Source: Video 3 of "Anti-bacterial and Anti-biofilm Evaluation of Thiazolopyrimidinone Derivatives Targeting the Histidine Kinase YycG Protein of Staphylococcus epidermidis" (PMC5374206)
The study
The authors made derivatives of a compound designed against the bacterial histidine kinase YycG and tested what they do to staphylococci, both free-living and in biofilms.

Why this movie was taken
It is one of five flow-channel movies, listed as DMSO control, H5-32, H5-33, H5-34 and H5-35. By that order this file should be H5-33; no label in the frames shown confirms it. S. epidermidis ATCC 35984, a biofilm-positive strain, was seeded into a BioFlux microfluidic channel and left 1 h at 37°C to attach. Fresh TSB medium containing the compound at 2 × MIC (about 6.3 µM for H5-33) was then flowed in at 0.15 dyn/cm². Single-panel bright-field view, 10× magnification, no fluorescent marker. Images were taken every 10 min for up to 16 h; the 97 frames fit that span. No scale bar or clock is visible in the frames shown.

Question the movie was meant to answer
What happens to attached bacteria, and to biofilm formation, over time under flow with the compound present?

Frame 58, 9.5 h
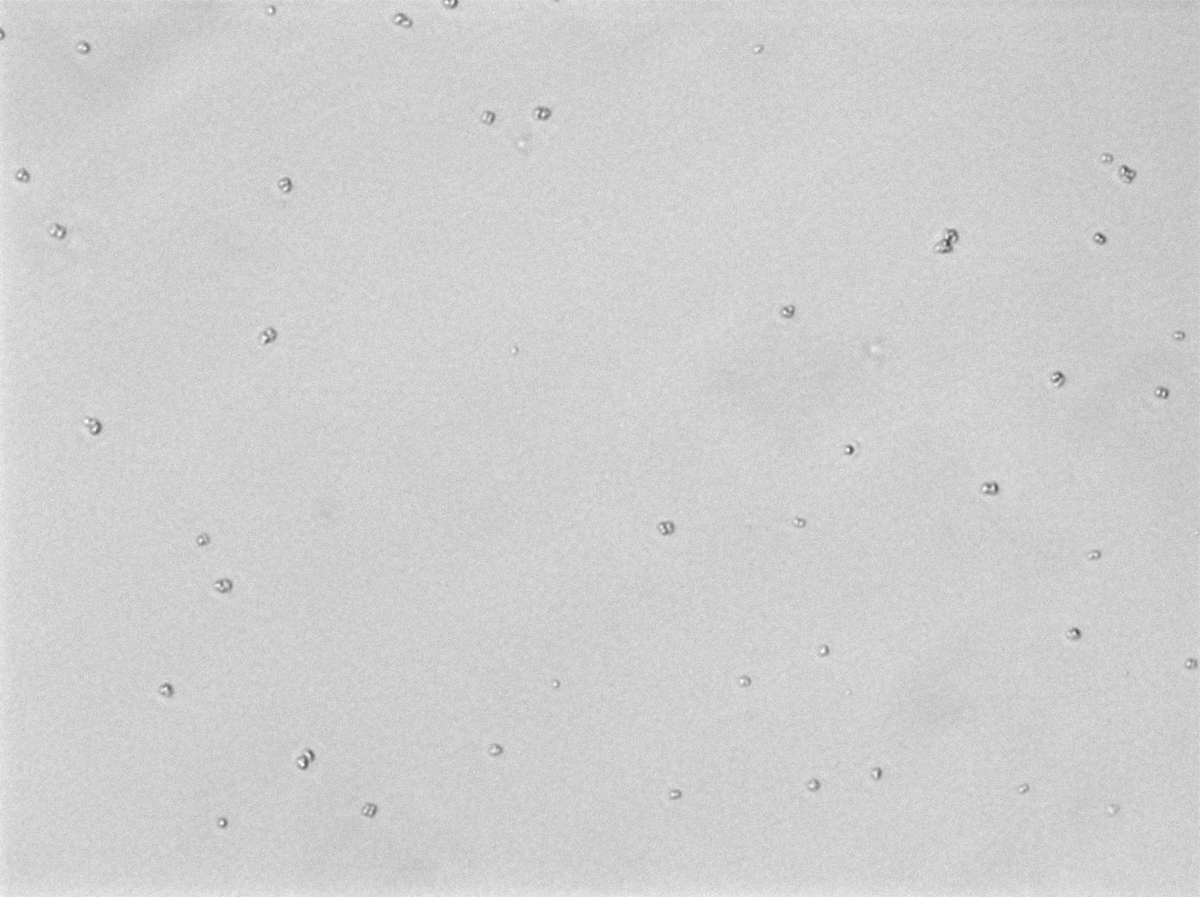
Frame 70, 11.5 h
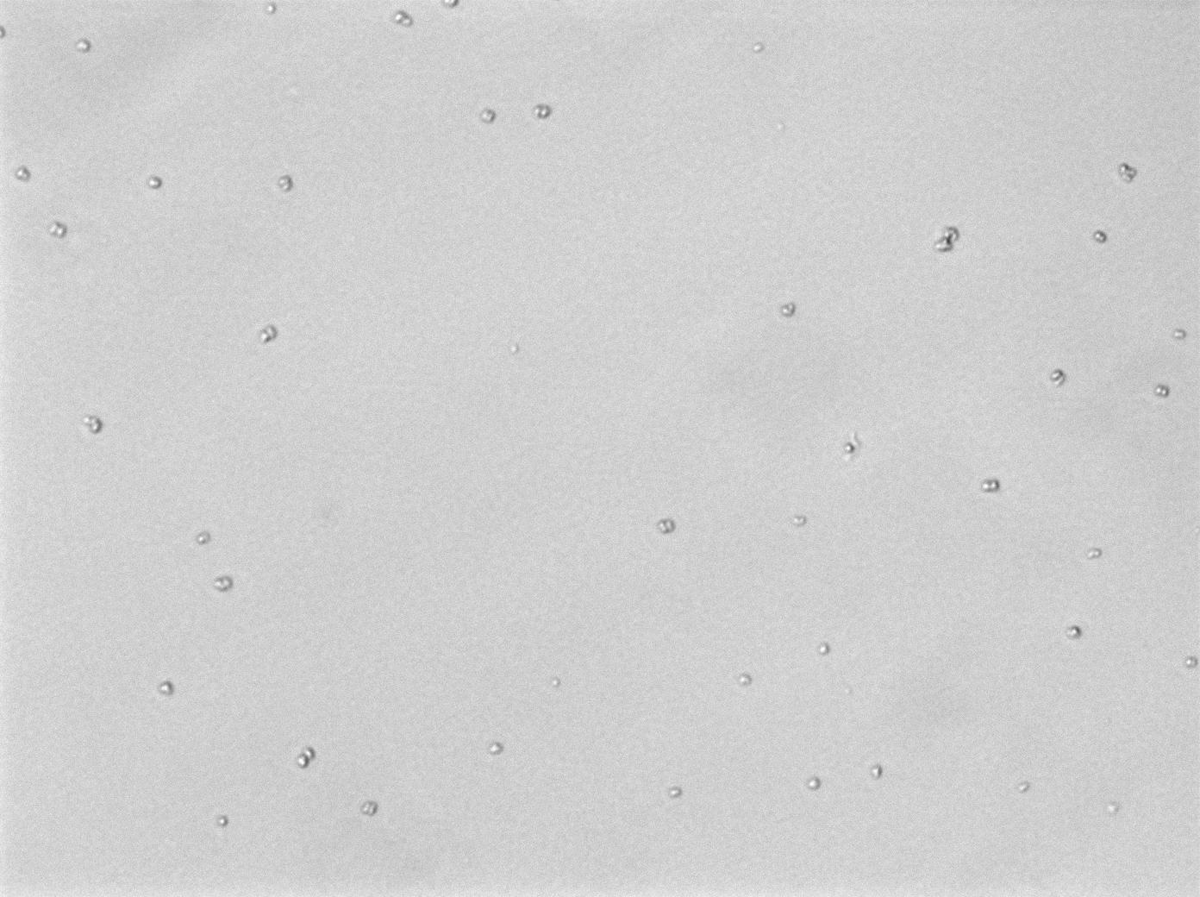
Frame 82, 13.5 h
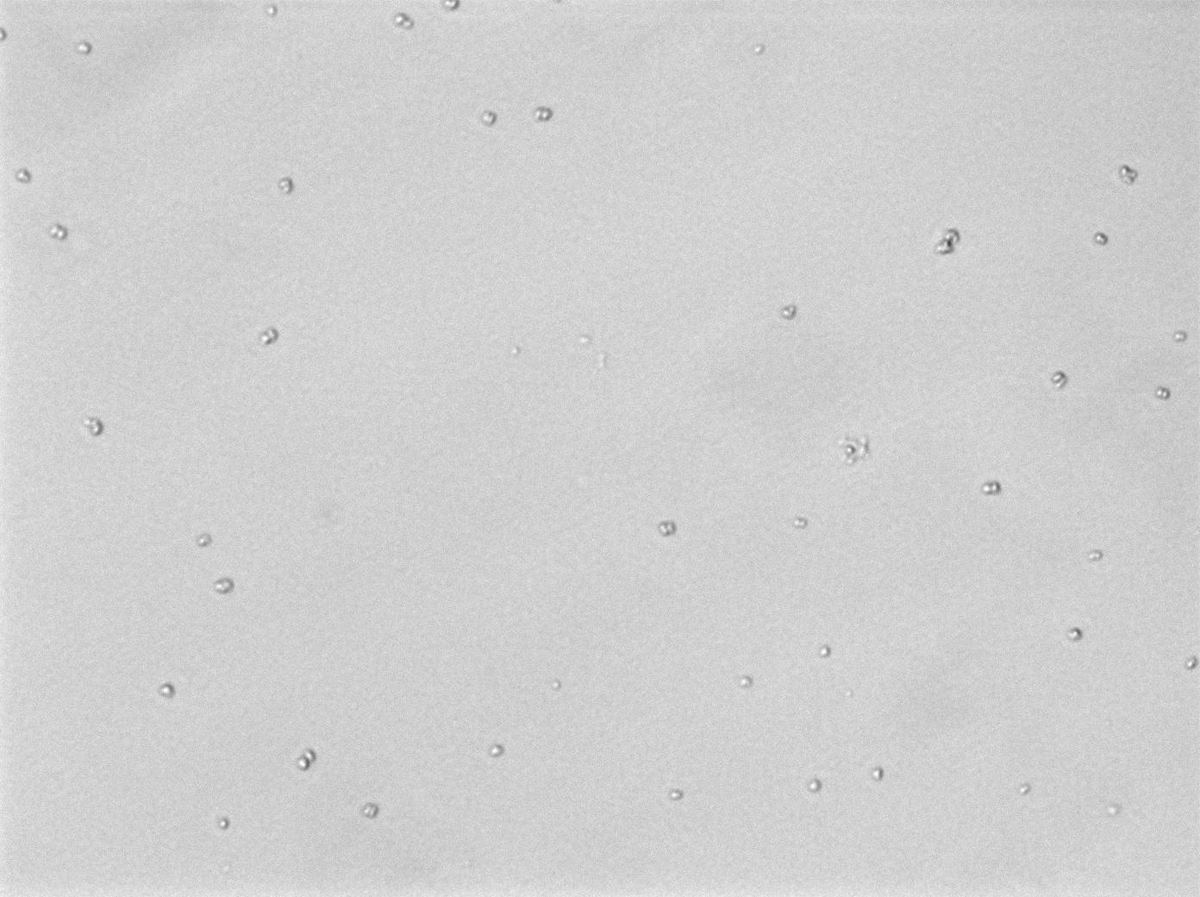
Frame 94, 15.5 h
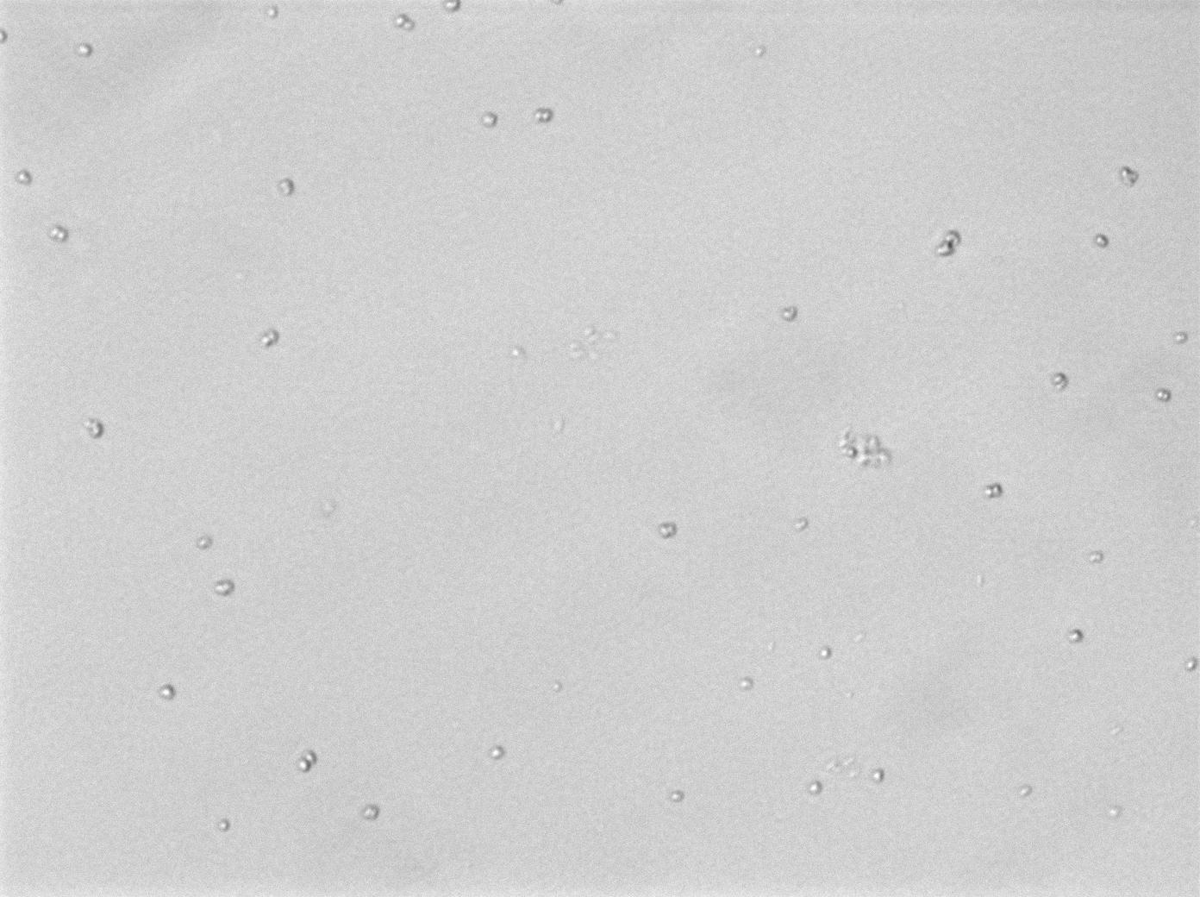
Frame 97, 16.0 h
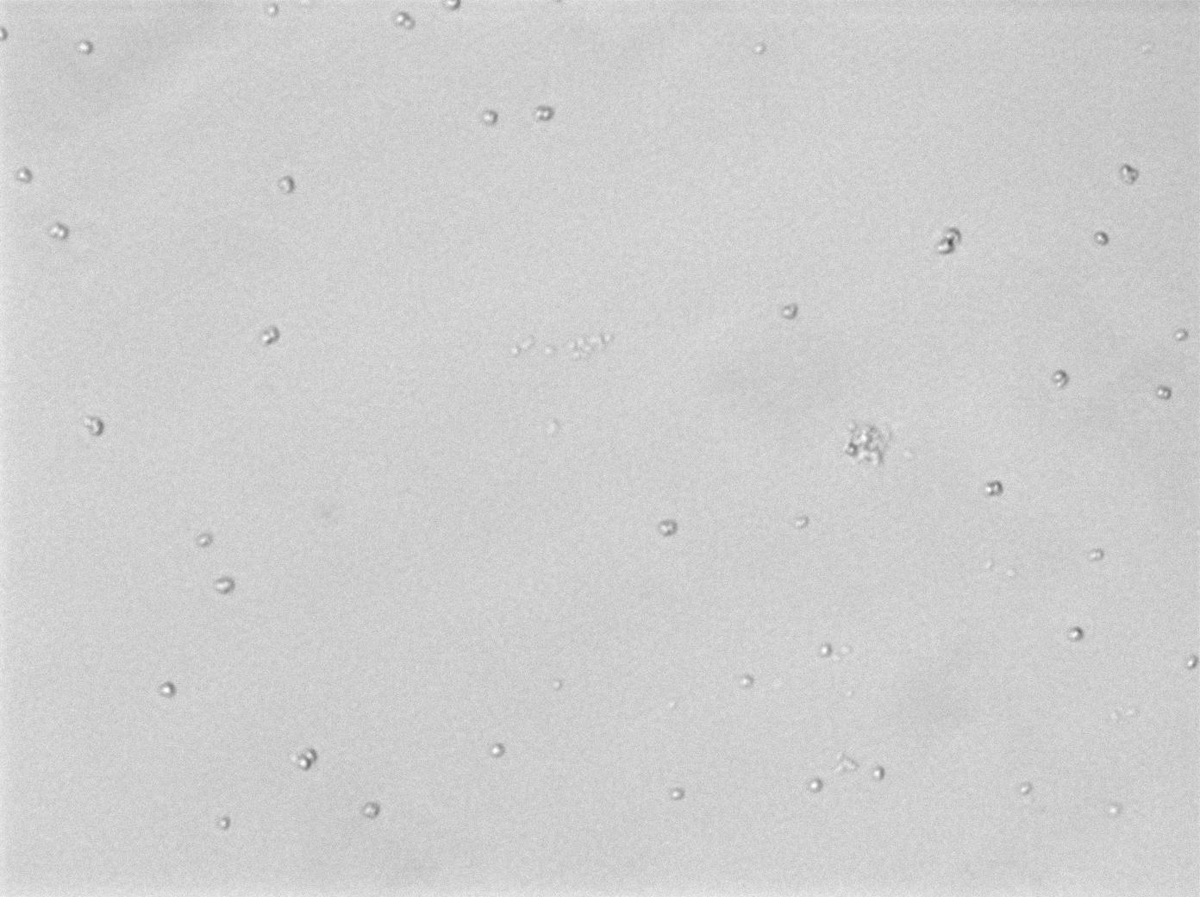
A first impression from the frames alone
A flexible, forked appendage on one founder turns into a growing tuft. Seen: a pale, thin appendage appears from about 9.7 h, is forked by 10.2 h, and by 13.5 h pale pieces surround the darker body; the tuft then more than doubles in extent by 15.5 h. No other founder does this. Inference: the dark founder either serves as an anchor for another growing cell type or is itself the source. Wall-deficient (L-form-like) extrusion is a creative alternative, because a wall-remodelling block could favour misshapen growth, but ordinary medium without osmotic support makes it less likely. Free rods multiplying elsewhere favour a rod-shaped cell attached to the founder.

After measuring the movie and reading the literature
Possible stray bacteria grow on a stalled coccus
In a channel where a drug has stopped staphylococci from growing, pale, seemingly elongated bodies beside one stalled cell (1 of 17 measured) become a growing tuft; similar bodies increase on bare surface, so a contaminant that the drug does not affect is likely but unproven.

What this movie cannot tell comes first: no stain, culture or label identifies the cells in the tuft, and the one shape measurement did not separate the free bodies from a compact founder. Contamination is therefore an inference.

The tuft itself is real. In this channel the dark founders mostly stay put for hours, while in the DMSO movie staphylococci make packets of dark cocci within the first hours. One founder right of centre then gains a pale structure that forks, swings about and becomes a tuft. It is 1 of 17 founders measured: ring texture rises from 2.44 to 9.37, with nothing comparable and sustained around the other 16. Area doubles in roughly an hour after 12 h. Earlier growth is less secure: by eye the structure appears at 9.7 h, but texture first clears baseline at 10.0 h and returns to it at 12.0 h.

Two parts of the first reading need correcting. The site already carried a faint spot at a fixed angle from at least frame 22, which may be a seed, a fragment or a stalled cell. And a second founder has a pale body at or near it after 15 h, although attachment there is doubtful.

Bare surface offers the best clue. Near x 600, y 345 a pale body appears at 12.5 h, about 95 px from the nearest founder, and about nine are present by 16 h. A second free site starts at about 14 h, closer to founders. These bodies resemble the tuft's pieces, which fits one drug-insensitive cell type settling and dividing in several places. Against that, apparent area doubling is slower at the free site, 1.5 h. The paper's table gives a reason such a cell could grow: H5-33 stops staphylococci near 3 uM but does not inhibit the tested E. coli at 200 uM. A tolerant S. epidermidis survivor remains possible, because the dose is below the MBC. Wall-deficient growth is unlikely in plain TSB, since the L-form work read here used osmotic support.

No founder tuft was seen in 0 of 4 other movies as sampled; Video 2 has one late free cluster, of darker bodies. The paper reports only reduced biofilm, and Figure 3 cannot resolve the tuft. Rods gathering at staphylococci are published, as is leeward attachment in flow. What remains is a caution: late growth in this movie may not be staphylococcal. Gram staining or plating the channel effluent would settle it.

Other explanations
1. S. epidermidis escape or tolerant cells with altered appearance, about 22%. For: outgrowth starts at a founder; 2 x MIC (6.3 uM) is below the MBC of 12.5 uM, so survivors are expected; rod shape was not proven by measurement. Against: pale reorienting pieces by eye rather than dark packets, and one free site starting away from founders. Drifting daughters could still seed it; flow direction is inferred from founder drift only.
2. Non-growing debris, matrix or fibre caught on the founder, about 7%. For: captured material could swing and accumulate; area and texture dip back to baseline in frames 71 and 73. Against: sustained rise later, and rising body count at a free site.
3. Wall-deficient (L-form-like) extrusion, about 4%. For: the target regulates wall metabolism. Against: published L-form growth used about 0.5 M sucrose osmotic support and this is TSB; straight pieces; no visible loss of the founder. Not directly tested.
4. Focus drift or optical artefact, about 2% for the late tuft. Founders do turn bright-centred over time and that alters halos, including the satellite measure after frame 50, but the 16 other founders lack the large ring rise.

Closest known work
NEAREST, PMC6910820 (opened, passages): live imaging of P. aeruginosa rods approaching, surrounding and invading S. aureus colonies. Same: rods gathering at staphylococci. Differs: known species, coverslip coculture, directed motility; here the cells are unidentified and attraction was not tested.
PMC7275075 (opened, passages): motile E. coli and P. aeruginosa attach on the leeward side of pillars in flow. Differs: fabricated pillars; here one founder, and flow direction and motility not established.
PMC8535051 (opened, passages): deliberate S. aureus and P. aeruginosa coculture in BioFlux over 24-72 h, biofilm coverage rather than single founders.
PMC5847170 (opened, passages): Gram-positive L-forms in osmoprotective medium; differs in medium and in shape.
PMC11389416, PMC4057637, PMC1660542: search abstracts only.
LEFT AS NEW: one unidentified tuft on one drug-arrested founder under flow; no new principle is shown.

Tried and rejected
A check used wrong coordinates and showed another founder. The first satellite measure hit the founder's own edge; a check returned nothing; a check replaced both, with late windows confounded by focus. The late-minus-early map lights up ordinary founders through small drift and is not a count of tufts. Aspect ratios did not separate free bodies from a compact founder. Not run, and no calls remain: founder-by-founder scan of the other movies, growth rate of DMSO S. epidermidis, flow direction, pixel size, close views of the remaining late spots. 'Artefact' in the novelty field means probable contamination of the experiment, not an imaging fault.

